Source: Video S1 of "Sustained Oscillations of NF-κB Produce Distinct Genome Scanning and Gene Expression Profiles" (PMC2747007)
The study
The authors use mouse embryonic fibroblasts from knock-in mice in which the endogenous p65 gene (an NF-κB subunit) is replaced by GFP-p65. They follow NF-κB in individual living cells at several timescales, and combine imaging with mathematical modelling, drug perturbation and gene expression measurements.

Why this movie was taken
It is part of the basic description of the response to the cytokine TNF-α with no other drug, and is the time-lapse field quantified in Figure S1. The single grey channel is GFP-p65, expressed at the low endogenous level, so the signal is dim; brightness reports where p65 is and how much is there. NF-κB activity is controlled partly by its movement between cytoplasm and nucleus, and the authors measured mean nuclear over mean whole-cell intensity. Cells received 10 ng/ml TNF-α and were imaged overnight (63x oil objective, 37°C). The methods give one image every 5 min, with TNF-α added at the second time point. No clock or scale bar is visible in the frames supplied.

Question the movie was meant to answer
How does the location of endogenous p65 in individual cells change over the hours after TNF-α, and how much do cells differ?

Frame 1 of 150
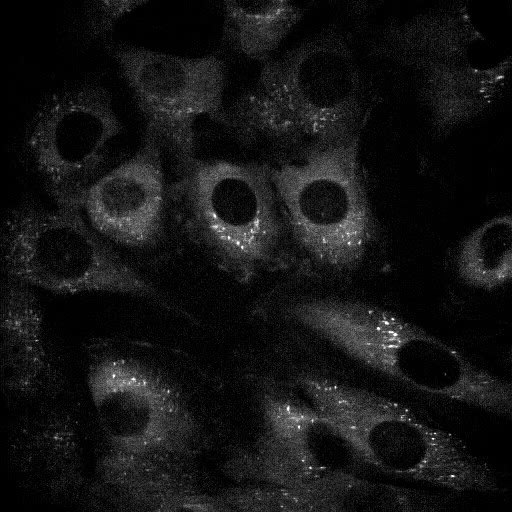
These fibroblasts are at rest, holding NF-κB in the cytoplasm: GFP-p65 fills the cell bodies diffusely while most nuclei stand out as dark ovals. From other work, p65, usually paired with p50, is retained by IκB proteins, which mask its nuclear localisation signal and, in the case of IκBα, carry it back out through nuclear export. TNF-α binding to its receptor activates the IKK kinase, which marks IκBα for destruction by the proteasome; freed p65 then enters the nucleus and switches on target genes. One of these encodes IκBα itself, so newly made inhibitor can pull p65 back out, a delayed negative feedback that can produce repeated rounds of entry and exit. The experiment asks how endogenous levels of p65 run this loop in each cell. By the methods, TNF-α arrives at the next time point, so this is the baseline.

The cells already differ. Cytoplasmic p65 is more abundant in some than others, and a few nuclei, such as that of the rounded cell left of the central pair, hold a visible signal, perhaps reflecting a different balance of import and export or some out-of-focus cytoplasm. The bright granules clustered beside many nuclei are probably autofluorescent lysosomes or other vesicles rather than active p65; they would inflate whole-cell intensity and so lower the measured ratio.

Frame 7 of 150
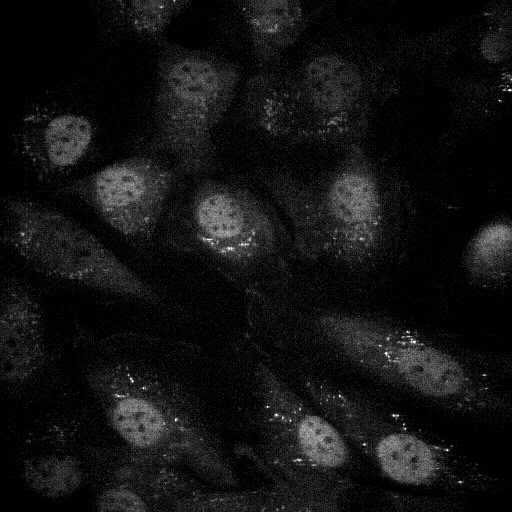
TNF-α has now tripped the switch in nearly every cell: p65 has left the cytoplasm and filled the nuclei. The cytoplasm dims as the nuclei brighten, so this is mostly relocation of existing p65, not new synthesis. Nuclei stayed dark for the first few time points, began to fill around frame 5, roughly matched the cytoplasm in many cells by frame 6, and exceed it now. If TNF-α arrived at frame 2, that is about 15 minutes of lag followed by some 10 minutes of rapid import. The lag probably covers IKK activation and destruction of enough IκBα to unmask p65.

The dark spots inside the filled nuclei are probably nucleoli, which exclude p65. The cells start nearly together but differ in extent: the two lower-right neighbours are strongly nuclear, while the elongated cell at the left edge has only about equalised. The perinuclear granules stay put while p65 moves, supporting their reading as vesicles.

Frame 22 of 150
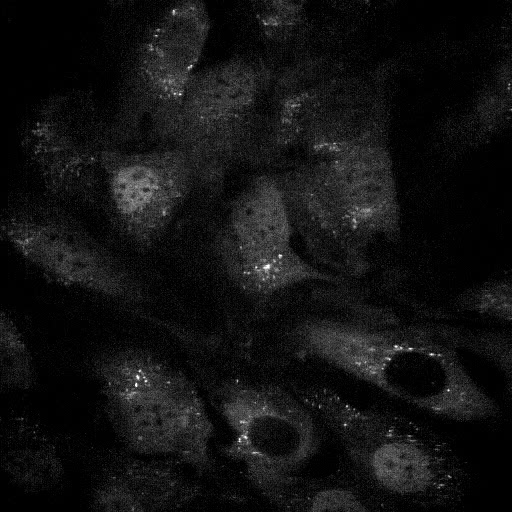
The cells have passed their peak of nuclear p65 and are now exporting it, each on its own schedule. Nuclear p65 peaked near frame 9, about 35 minutes after TNF-α if added at frame 2, then declined. The elongated cell at lower right stayed strongly nuclear until about frame 15, equalised by 17, and now has a dark nucleus; its left-hand neighbour below emptied at a similar time. Their cytoplasm brightened as the nuclei emptied, which points to export rather than bleaching or p65 loss.

Newly made IκBα is probably driving this by binding nuclear p65 and carrying it out, though falling IKK activity may help the inhibitor accumulate.

About 100 minutes in, synchrony is lost: the cell left of centre and the one in the lower-right corner remain nuclear, while the central cell is near equal. The elongated left-edge cell had merely lagged at frame 7; it became clearly nuclear by frame 9.

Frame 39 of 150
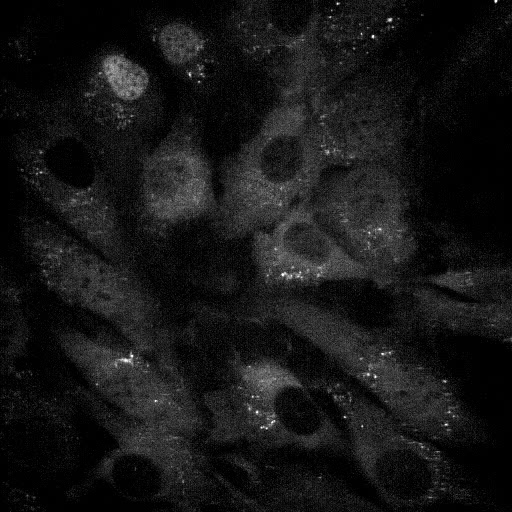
The first export was not the end of the response: TNF-α still drives the loop, and several cells now complete a second round of p65 entry and exit. The lower-central cell, empty-nucleated at frame 22, refilled by frame 28, stayed nuclear through 33 and is dark again now. Its elongated right-hand neighbour refilled by 31, stayed nuclear to about 37 and has since equalised. Second peaks thus come roughly 100 minutes after the first in one cell and nearer 120 in the other. Persistent IKK activity probably destroys the resynthesised IκBα, freeing p65 until more inhibitor is made.

Other cells follow other courses. The central cell emptied only by 29–31 and keeps a p65-poor nucleus, so it has not begun a second round. The left-edge cell never clearly emptied after its first peak, yet rose to a second one near 33. The lower-right-corner cell kept its nuclear p65 through frame 25, equalised by 28 and is only now dark. The cell left of centre emptied by about 33–36 and is partly refilling.

The upper-left cell appears to have divided: it rounded up by 28, with a dark central band probably marking chromosomes that exclude p65, and formed two daughters by 33. Both now have nuclear p65, one more strongly, so the pathway is active soon after division.

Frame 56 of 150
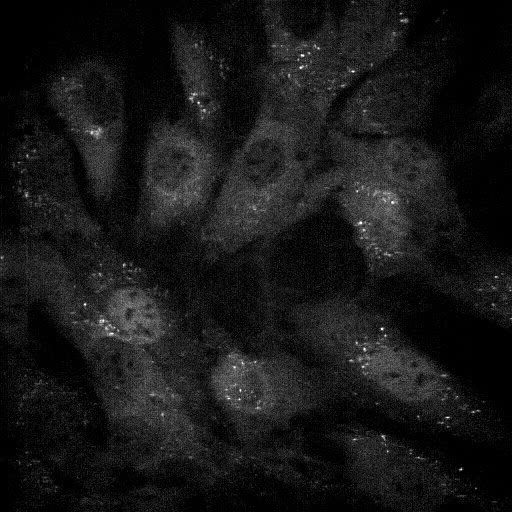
About four and a half hours into TNF-α, individual cells are still cycling p65, now in a third round and largely out of step. The lower-central cell kept an empty nucleus until about frame 45, refilled strongly by 50 and has roughly equalised now. Its peaks near frames 9, 30 and 50 give a period of about 100 minutes, consistent with one delay, IκBα resynthesis, setting each cycle. Its elongated right-hand neighbour trails, turning nuclear only by 53 and staying so. The left-edge cell peaks again by 56, nearly two hours after its second peak.

The original central cell, now displaced to the right and rich in granules, is slower still: its nucleus stayed p65-poor from about 29 to 52 and filled only by 54–55. Many re-entries are also weaker than the first: the cell now nearest the centre, which began toward the upper edge, and its left-hand neighbour only about equalise before their nuclei dim slightly again. Probably less IKK activity or more residual inhibitor limits each release of p65; bleaching alone would not change this nuclear-to-cytoplasmic balance.

The recent daughters both emptied by 47, but one had refilled to about equal by 50 while its sister stayed dark through 53 and is only starting now. Their timing thus separated soon after division, perhaps through unequal partitioning or random IκBα transcription.

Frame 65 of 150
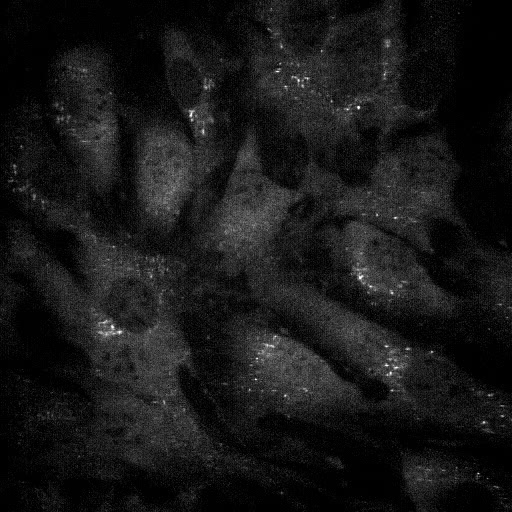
More than five hours into TNF-α, the cells are still shuttling p65, and neighbours are now doing opposite things at the same moment. The former left-edge cell, now left of centre, stayed strongly nuclear to about frame 60, equalised by about 63 and now has a dark nucleus, while the cell just below it emptied by 61 and has since refilled to about equal. The lower-central cell emptied by 59, stayed dark through 63 and has now abruptly equalised, as has the granule-rich cell to its upper right. Other nuclei remain dark in this frame, so a focus shift is unlikely to explain these re-entries.

The lower-central cell's fourth entry begins about 90 minutes after its third, so its rhythm holds. Equalising within about 10 minutes suggests IKK can still destroy IκBα quickly; the slower step is probably rebuilding the inhibitor.

The apparent sisters at upper left have diverged further: one filled clearly by 61 and has nearly equalised, while the other emptied.

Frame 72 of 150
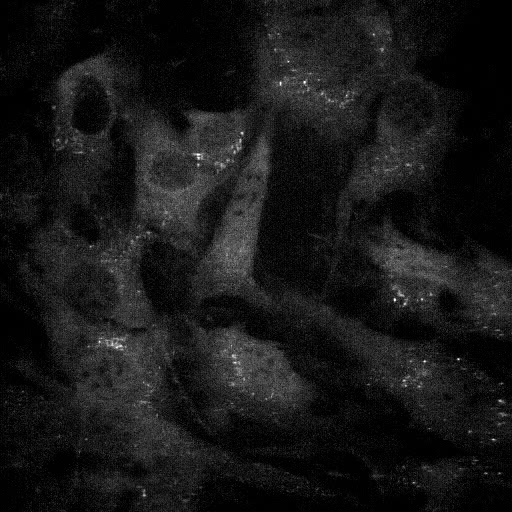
Nearly six hours into TNF-α, the cells still switch p65 in and out individually. The cell left of centre reaches the bottom of a trough: its nucleus darkened further through frames 66–70, began to refill at 71 and is only partly filled by 72. This rise after a low phase of about half an hour fits loss of IκBα once IKK overcomes the inhibitor. The apparent sisters at upper left have exchanged states: the oval one went from near-equal to a very dark nucleus by 72, while the small tapered one to its right, dark at 66–70, refilled to about equal. The larger cell just below the tapered sister had been near equal for about an hour, and its nucleus is now dimming from 71. Opposite changes in nearby cells under the same TNF-α point to cell-intrinsic timing. The lower-central cell holds its re-entered p65 with nucleoli visible, so it has not yet begun export.

The fibroblasts are also moving. The central cell's right edge pulled in and its contact with its neighbour thinned to a strand, opening a wide gap by 71. Its p65 stays near equal despite this remodelling; its brighter look may partly reflect a thicker, narrower body.

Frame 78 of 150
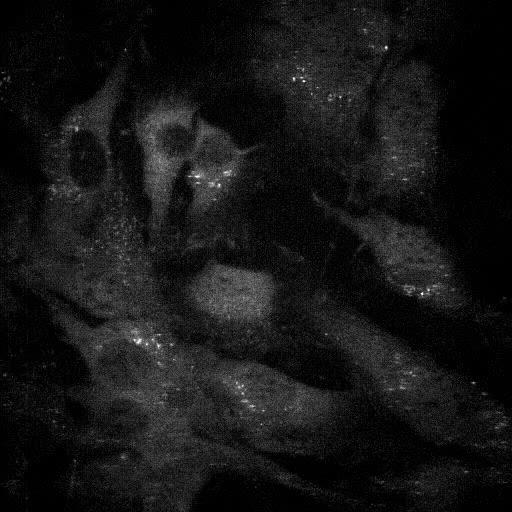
TNF-α is still cycling p65 in these cells, about six and a half hours in, and one upper-left cell shows how quickly p65 can leave. The larger cell whose nucleus began dimming at 71–72 had stayed near equal since about frame 58; within about 15 minutes it emptied to a sharp dark oval by 74, as its cytoplasm brightened and its body drew into a tapered shape, and it stayed low through 77. The granule-rich cell beside it, one of the apparent sisters, had only just equalised at 72–73 and already shows a slightly dim nucleus from about 76, so its re-entry was weak and brief. Its sister, the oval cell to the left, keeps a dark nucleus, perhaps beginning to refill. The cell below the one left of centre has also begun exporting by 78. The lower-central cell has not emptied, so this re-entry is lasting. Probably each cell reaches the inhibitor level needed for export at its own time.

The central cell shortened gradually, then lost its long upper extension between 77 and 78, collapsing into a compact body. This fits release of a stretched adhesion under contractile tension, though rounding before division is possible. Its greater thickness probably explains its brightness, which need not mean more p65.

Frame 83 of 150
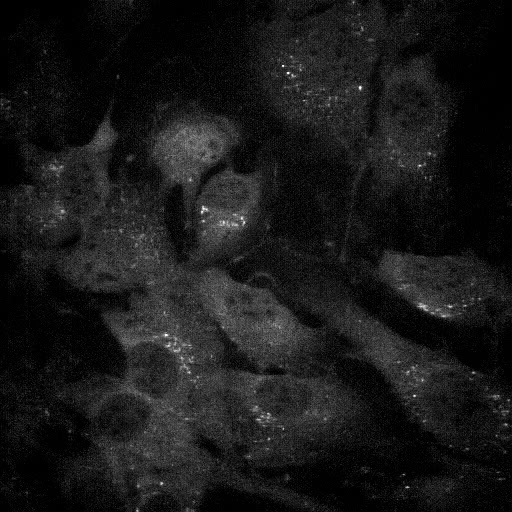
Some cells are releasing p65 from its inhibitor while others recapture it, about seven hours into TNF-α. The tapered upper-left cell, with a distinct dark nucleus at frame 78, reached near equality by 80 and now has a slightly bright nucleus showing nucleoli. Its p65-poor phase lasted only about 40 minutes, but this entry comes about 110 minutes after the last, near frame 58, so the full cycle keeps close to the early period. The oval cell to its left refilled more gradually, nearing equality by 82–83.

The opposite switch occurs elsewhere: the lower-central cell finally exports, its nucleus darkening from about 79–80 after some 75 minutes of nuclear p65, and the far-right upper cell turns dark by 82–83. The two nuclei below the cell left of centre also empty further. Probably new IκBα is accumulating in these cells.

The central cell re-spread and flattened with nucleoli visible, which argues against the mitotic rounding suggested earlier and favours contraction followed by re-adhesion.

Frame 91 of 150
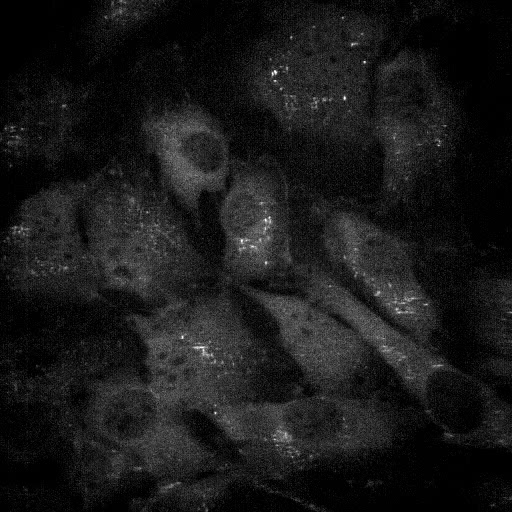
About seven and a half hours into TNF-α, the fibroblasts keep alternating p65 release and recapture without regaining synchrony. The tapered upper-left cell kept p65 in its nucleus through about frame 88, then exported it quickly: the nucleus was dimming by 90 and is a sharp dark oval in bright cytoplasm at 91. That is about 50 minutes after it equalised, probably long enough for new IκBα to accumulate. The elongated lower-right cell also exports, more gradually, and now has a very dark nucleus.

Its neighbours do the reverse. Of the two emptied nuclei below the cell left of centre, the upper equalised by about 86 and now shows only nucleoli, while the lower refills slowly and incompletely.

The lower-central cell stayed dark through 90 and may just be refilling. If so, this cycle has stretched to about 130 minutes, mainly through its long nuclear phase, so the period is not fixed even within one cell. The central cell stays near equal throughout, perhaps with import and export balanced.

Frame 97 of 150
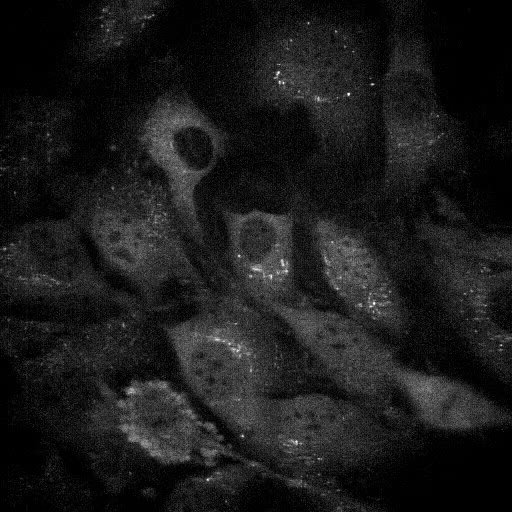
The fibroblasts are still cycling p65 on separate schedules about eight hours into TNF-α. The lower-central cell's refilling is now confirmed: its nucleus nearly equals the cytoplasm by 92–93 and then shows only nucleoli, about 135 minutes after its previous re-entry. The granule-rich cell to its upper right fills over 93–97. Meanwhile the tapered cell empties its nucleus further, and the granule-rich cell beside it contracts and shows a darker nucleus by 96–97, consistent with export.

The elongated lower-right cell drops its long process between 92 and 93 and pulls into a compact body, probably by contracting after its adhesions released. Its very dark nucleus vanishes in that same step, so thicker cytoplasm over the nucleus could mimic re-entry, though nucleus-sized dark spots later hint at some real import.

The lower-left cell, with a p65-poor nucleus through 96, abruptly shrinks and blebs all round by 97, leaving a retraction strand. This fits apoptotic blebbing; TNF-α can trigger caspase-8, and NF-κB normally induces survival genes. One frame cannot establish death or its cause.

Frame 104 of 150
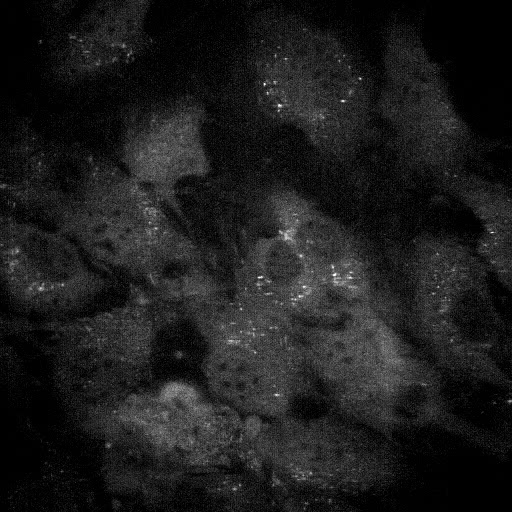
About eight and a half hours into TNF-α, some cells still run the full p65 cycle. The tapered upper-left cell keeps a sharply p65-poor nucleus through frame 98, fills quickly from 99 to 101, and by 102 its nucleus cannot be told from its cytoplasm. This comes about 105 minutes after its last equalisation, close to the early period. It stays anchored by its tail meanwhile, but broadens. The far-right upper cell also equalises, while the left-edge cell does the reverse, its nucleus dimming by 101–103. The lower-central cell holds its p65, showing only nucleoli.

The blebbing lower-left cell re-spreads from 99 and loses most surface blebs by 103–104. This weakens the apoptosis reading and favours reversible, contraction-driven blebbing, though its fate is unsettled.

The compact lower-right cell rounds further by 99, then appears to flatten against its neighbour, where a p65-poor nucleus shows from 101. If it is the same cell, its apparent re-entry was probably mostly a thickness effect.

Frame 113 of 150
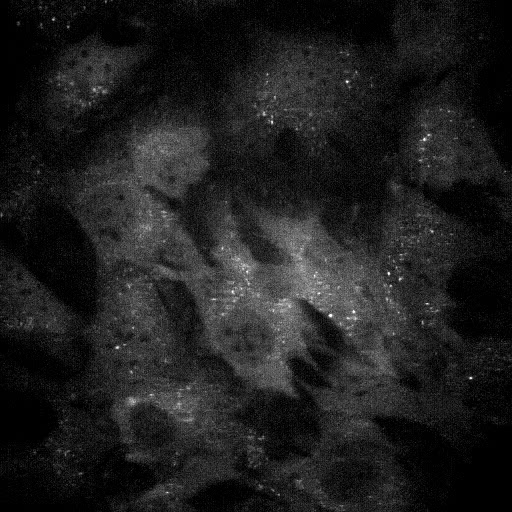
More than nine hours into TNF-α, the fibroblasts still export and re-import p65 on independent schedules. The lower-central cell, now near the lower edge, showed only nucleoli until about frame 106, dims from 107–109 and has a clear p65-poor nucleus by 110–113. Its nuclear phase since 92–93 thus lasted roughly 75–80 minutes, much like the previous one, so this cell still runs the full loop. The broad cell above and to its left, which had refilled by 86, behaves differently: its nucleus showed little but nucleoli for about two hours and is only slightly dimmer than the cytoplasm by 113, perhaps because IKK keeps removing new IκBα. The left-edge cell does the reverse of the lower-central one, refilling by 105–107.

The formerly blebbing cell flattens between 105 and 107, and a smooth, intact, p65-poor nucleus emerges by 109–111. Survival over this interval argues strongly against the apoptosis reading, and its p65 is again being kept out of the nucleus.

The granule-rich cell above and right of the broad one empties by 107–109, then loses nuclear contrast by 112, though contraction and thickening could mimic re-entry. Neighbouring cells are also pulling apart, leaving strands across widening gaps.

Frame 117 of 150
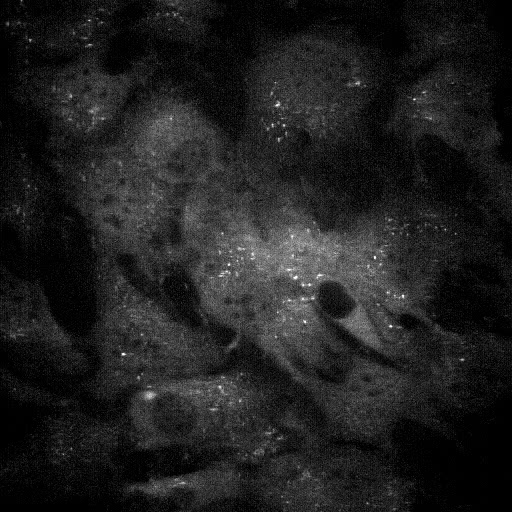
More than nine and a half hours into TNF-α, p65 control still differs between touching cells. The broad central cell reverses the dimming seen at frame 113: its nucleus is still dim at 114 but shows only nucleoli by 115, and stays that way. So that was a shallow, transient dip, not the end of its nuclear phase; probably IKK removed new IκBα before it could build up, though the cell's changing shape may have affected the contrast. The lower-central cell, near the lower edge, starts to refill, its nucleus losing contrast over 115–117.

In the granule-rich cluster to the right of the broad cell, p65 is held out of one nucleus: a small, round one emerges at 114 and is sharply p65-poor by 115–117 beside bright cytoplasm. It is smaller than the granule-rich cell's nucleus at 107–111 and appears well away from it, so it may belong to another of the overlapping cells; a second export by the same cell cannot be assumed.

The tapered upper-left cell starts exporting too, its nucleus dimming at 116–117, about 75–80 minutes after it filled.

The broad cell also spreads: the strands beside it broaden into a sheet by 114, narrowing the gap to its neighbour, so this separation is reversible.

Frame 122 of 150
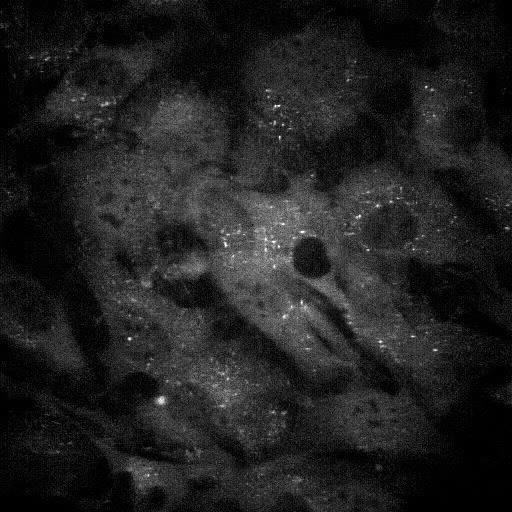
Ten hours into TNF-α, more cells are returning p65 to the cytoplasm, again on separate schedules. The granule-bearing cell above and left of the tapered one shows only nucleoli through about frame 120, then dims across its whole nucleus, leaving a clear p65-poor oval by 122. A granule-bearing cell that migrated in from the right edge, replacing the earlier far-right upper cell, also develops a dim nucleus by 121–122, and the cell right of the sharply dark nucleus reveals its own p65-poor oval from 119. New IκBα is probably outpacing its destruction in these cells. The lower-central cell does the reverse, its nucleus no longer darker than the cytoplasm by about 119, some two hours after its last entry.

The tapered cell does not complete the export reported at 117: its nucleus becomes indistinguishable again from about 119, so that was a shallow dip or a change in cell overlap. The formerly blebbing cell loses nuclear contrast while retracting its left edge, so early re-entry is possible but thickening could mimic it.

The granule-rich cell keeps p65 out of its nucleus throughout, even as that nucleus shifts several micrometres or more, while the adjoining broad central cell still shows only nucleoli.

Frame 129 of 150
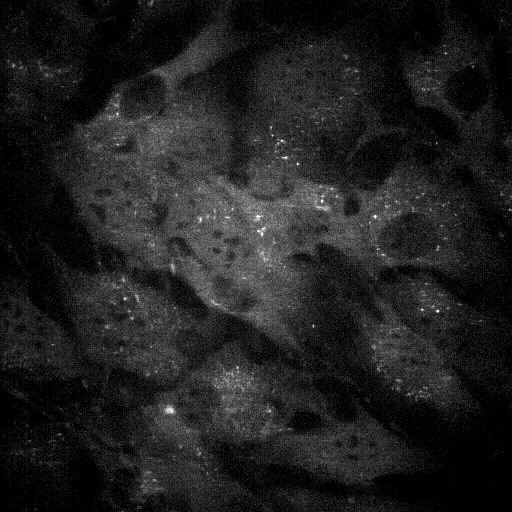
Over ten and a half hours into TNF-α, p65 is returning to one nucleus while neighbours hold it out. The granule-rich cell's nucleus is sharply p65-poor at frames 122–123, fills stepwise from 124, and by 128–129 nearly matches the cytoplasm. The nuclear outline stays recognisable through most of this, and nucleolus-like spots appear inside, so this is probably genuine import rather than thickening. Taking about 25 minutes, it is slower than the abrupt re-entries seen earlier, perhaps because weaker IKK activity removes IκBα more gradually.

Elsewhere export deepens: the far-right upper cell and the granule-bearing upper-left cell, whose nuclei were only dimming at 122, have clear p65-poor nuclei by 127 and keep them. The broad central cell still shows only nucleoli, extending its nuclear phase beyond three hours apart from the shallow dip.

That cell also withdraws its long processes between 124 and 129, widening the gap beside it, without an obvious p65 switch.

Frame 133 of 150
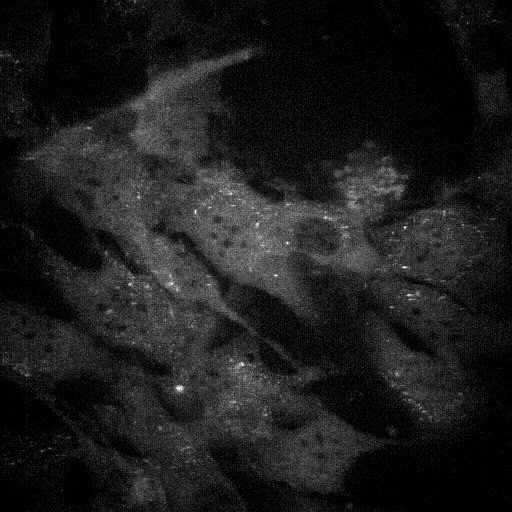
Two adjoining fibroblasts are switching p65 in opposite directions more than ten and a half hours into TNF-α. The granule-rich cell, whose nucleus had almost filled by frame 129, now exports: a p65-poor oval is clear by 131 and persists. Its re-entry was therefore brief, probably because only part of its IκBα was lost and the inhibitor recovered quickly. Its neighbour on the right does the reverse: the nucleus loses its dark contrast from 130 and shows only nucleoli by 131–133, about an hour after it was seen p65-poor. The broad central cell still shows only nucleoli.

The large, dim upper-central cell, still spread with nucleoli visible at 132, vanishes by 133, leaving a void with a compact, blebbing body at its edge. This is probably that cell collapsed, though an adjacent cell could have contributed. Apoptosis is possible, but the earlier blebbing cell recovered, so violent contraction after detachment remains open. Its p65 was not excluded from the nucleus beforehand, so lack of nuclear NF-κB does not readily explain the collapse.

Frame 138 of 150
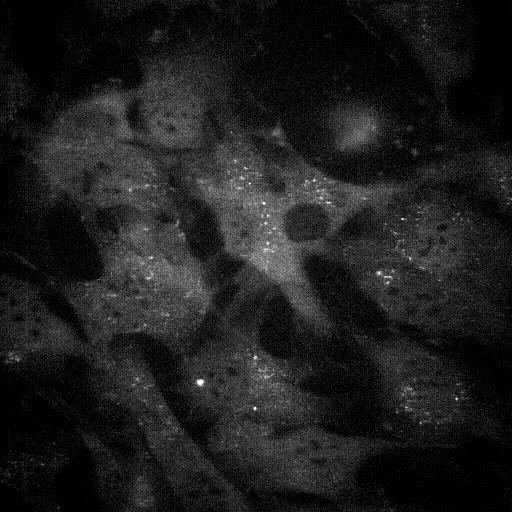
More than eleven hours into TNF-α, touching fibroblasts still hold opposite p65 states. The granule-rich cell completes its export: its nucleus darkens further by frame 134 and stays sharply p65-poor through 138, so newly made IκBα is probably holding its own against IKK for now. The adjoining broad central cell and the right-hand neighbour keep p65 in their nuclei, showing only nucleoli. This fits loops timed inside each cell rather than by the shared cytokine.

The blebbing body left by the collapse loses its coarse blebs by 136 and becomes a compact, blurred mass, probably lifted above the focal plane, with small fragments nearby. About 25 minutes without re-spreading, plus these fragments, strengthens the apoptosis reading, though the earlier blebbing cell took longer than this to flatten, so death is unproven.

Its neighbours probably extend thin sheets into the vacated space: a smooth, curved margin forms below the body by 136, and the gap narrows.

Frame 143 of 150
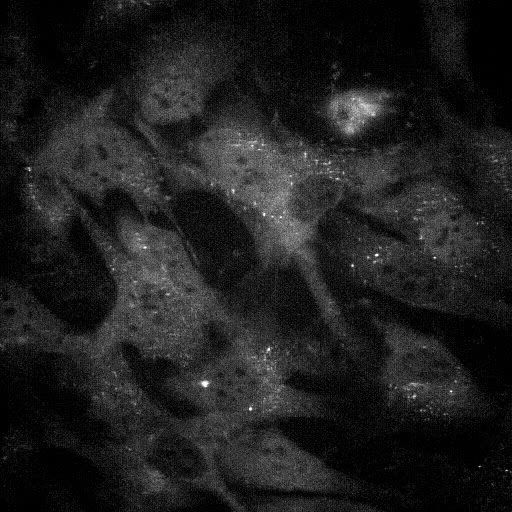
Nearly twelve hours into TNF-α, the granule-rich cell is releasing p65 into its nucleus again. The nucleus stays sharply p65-poor through about frame 140, starts to lose contrast at 141–142 and is only moderately darker than the cytoplasm by 143. Its outline persists, favouring import, though overlying cytoplasm could contribute. This refill starts roughly 90 minutes after the one at 124, so even this brief-entry cell probably keeps close to the early IκBα-set rhythm. The cell adjoining it on the left still shows only nucleoli.

Near the lower-left edge, a p65-poor nucleus emerges at 142–143 as the cells there reshape, so export cannot be separated from thinning or movement.

The collapsed body sharpens and brightens from 142 but remains compact, with dark inclusions and nearby fragments. About 50 minutes without re-spreading makes death more likely, still unproven. Neighbouring cells continue spreading beneath it, while the gap left of the granule-rich pair widens as cells there retract.

